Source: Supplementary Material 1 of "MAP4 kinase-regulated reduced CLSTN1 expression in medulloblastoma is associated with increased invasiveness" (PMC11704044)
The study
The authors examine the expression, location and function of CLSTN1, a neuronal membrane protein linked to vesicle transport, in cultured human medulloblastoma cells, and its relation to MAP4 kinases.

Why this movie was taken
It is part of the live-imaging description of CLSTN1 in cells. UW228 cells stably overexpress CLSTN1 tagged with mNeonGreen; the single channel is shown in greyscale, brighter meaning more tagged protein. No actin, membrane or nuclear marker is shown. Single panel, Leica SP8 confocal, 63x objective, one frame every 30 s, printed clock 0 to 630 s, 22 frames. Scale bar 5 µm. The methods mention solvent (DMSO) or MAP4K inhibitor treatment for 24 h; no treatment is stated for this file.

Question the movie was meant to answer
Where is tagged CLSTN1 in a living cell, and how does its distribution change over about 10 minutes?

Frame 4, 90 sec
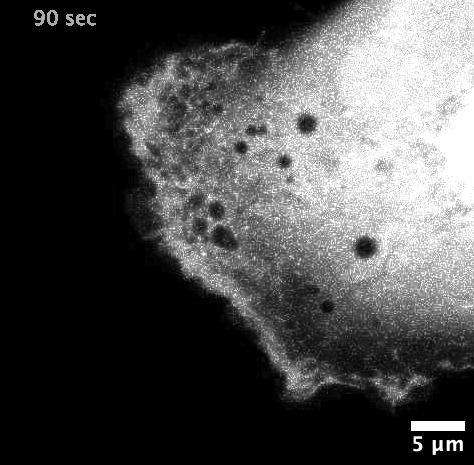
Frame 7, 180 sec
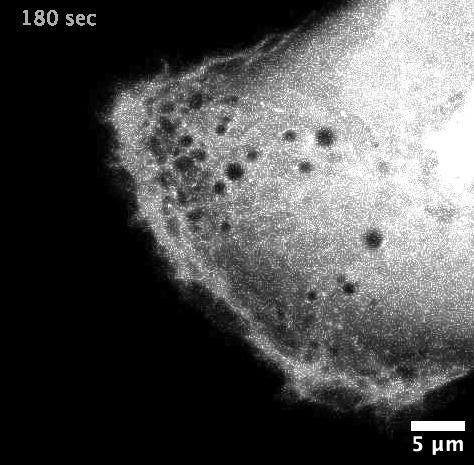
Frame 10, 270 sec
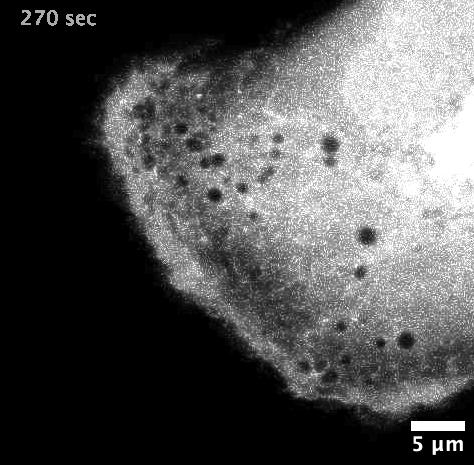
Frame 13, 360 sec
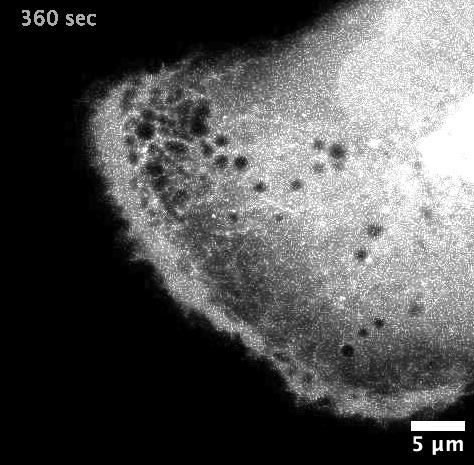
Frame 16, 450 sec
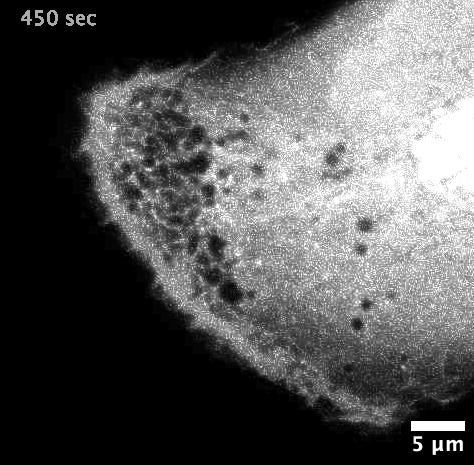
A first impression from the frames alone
Most compartments seem to vanish near the edge, while a minority travel inward. Seen: the left-edge cluster of 90-120 s breaks up over the next few frames, and the crowded belt of 480-510 s is largely gone from the left edge by 600 s. Far fewer vacuoles appear on the inward route than leave the packs. A few persist, such as the one about 2.2 µm wide that moves some 8 µm from 450 to 630 s. The late loss overlaps the focus change at 540 s, but the 120-180 s turnover does not. Established: some macropinosomes fail to seal or return their contents to the surface. Inference: there may be two fates, local collapse, regurgitation or fusion near the edge versus maturation inward, perhaps selected by size.

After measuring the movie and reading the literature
Vacuole packs come and go at edge
In one tumour cell, packs of probably fluid-filled bubbles behind the moving edge break up within minutes, but the movie cannot show whether most are lost, merge, move inward or leave the focal plane.

The dark round compartments behind the CLSTN1-bright edge are probably macropinosomes; the authors call them endocytic vesicles. No marker tests that, nor whether any of them collapses or releases its contents. The claim also needs single-vacuole fates, and that test came out against it: next-frame links beat chance by only about 0.2, equally in the belt and deeper in the cell.

What is seen is turnover. The lower pack breaks up in 2 of 2 episodes in this one cell; the upper pack does not vanish (13 at 480 s, 16 at 600 s, 17 at 630 s). In the early episode the lower pack falls from 7 to 1 between 150 and 270 s, with no focus step, while the number deeper than 8 µm rises from 8 to 11. So it does not show that far fewer arrive than leave. In the late episode the lower belt falls from 14 to 1 between 510 and 600 s and inward numbers do not rise, as the first reader said, but a focus step at 510-540 s, seen also in MOESM2 and MOESM4, overlaps it. The fall goes on after the step. One large vacuole does travel about 7.8 µm, tracked in 7 of 7 frames.

I tested whether merging explains the loss. In the one measurable cell of MOESM5, shaft volume grows from 17 to 93 µm3 between 300 and 480 s while the tip loses some, and the largest vacuole reaches 5 µm. That fits merging and inward movement. From 480 to 630 s it does not: the tip thins from 18 to 12 vacuoles, yet the shaft falls from 93 to 65 µm3 and the largest vacuole shrinks. Counts and median size do not show steady coarsening. In the main movie the large vacuole gains too little to absorb the pack. Merging is thus one likely route, not shown to be the main one; collapse, shrinkage and movement out of the plane all remain open. Size selection is untested as well, with weak and opposite hints from the two cells.

The biology is established elsewhere. In other human cells nascent macropinosomes are squeezed inward, round up and then fuse, and only about 40% gain endosomal identity; macrophage volumes show fusion and failed sealing. The source paper shows the vesicles in Fig. 4; nothing read there follows their fate, and Figs 2 and 6 hold fixed-cell and biochemical data. What remains new is only the cell type. Drug or solvent treatment of this cell is not stated. Fast z-stacks with a dextran pulse would decide.

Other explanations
1. Out-of-plane movement or focus. FOR: single plane; shared step at 510-540 s. AGAINST: no step at 90-240 s; late decline continues after the step. Major contributor to the late episode about 35%, to the early one about 15%.

2. Collapse or return to the surface as the dominant route. FOR: known elsewhere; no inward gain in the late main episode or late MOESM5. AGAINST: early inward counts rise; nothing seen opening to the surface. About 30%; not testable here.

3. Osmotic shrinkage. FOR: largest MOESM5 vacuole 4.62 to 3.83 µm at 510-630 s; known in macrophages (abstract). AGAINST: one vacuole, z unknown; belt loss takes 30-90 s. About 10% as main route.

4. Selection by size. Needs lifetimes against starting size: cannot be run, because linking is near chance. AGAINST: at 360 s, 1 of 12 upper inward vacuoles exceeds 1.5 µm against 5 of 22 in the upper belt. FOR: in MOESM5 the shaft ones are larger (median 2.17 against 1.58 µm at 480 s). About 7%.

5. Gaps between ruffles rather than closed vacuoles: possible for irregular edge profiles. About 10% for most of the pack.

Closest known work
Nearest: PMC8590015 (opened). Nascent macropinosomes near the membrane are squeezed and irregular, are pushed inward, round up and only then fuse readily; about 40% in wild type gained endosomal identity; in Phafin2 knockouts 20% did and the rest collapsed and receded to the plasma membrane. Same: two fates, squeezed-to-round shape. Differs: other cell types, fate markers, no CLSTN1. Left as new: only the cell type, with weaker evidence.

PMC8355319 (opened): macrophages in lattice light-sheet; ruffles recede, adjacent macropinosomes fuse, spherical ones collapse into the surface under PI3K inhibition.

PMC9203271 (abstract only): macropinosome shrinkage by ion efflux. PMC8203412 (abstract only): some cups close, many turn into tubules. Searches on size and lifetime gave no paper on size-selected fate among titles and openings read.

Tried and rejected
Rejected from my first draft: that MOESM5 packs empty by becoming fewer and larger with volume kept. The tip/shaft split supports inward build-up only at 300-480 s; afterwards both compartments lose volume, and counts and median size do not show steady coarsening.

Also rejected: loose blob counts; lifetimes from linking; main-movie volumes (a check failed, a check outlines dark cytoplasm); first MOESM5 passes (a check cut off the shaft, a check missed many vacuoles).

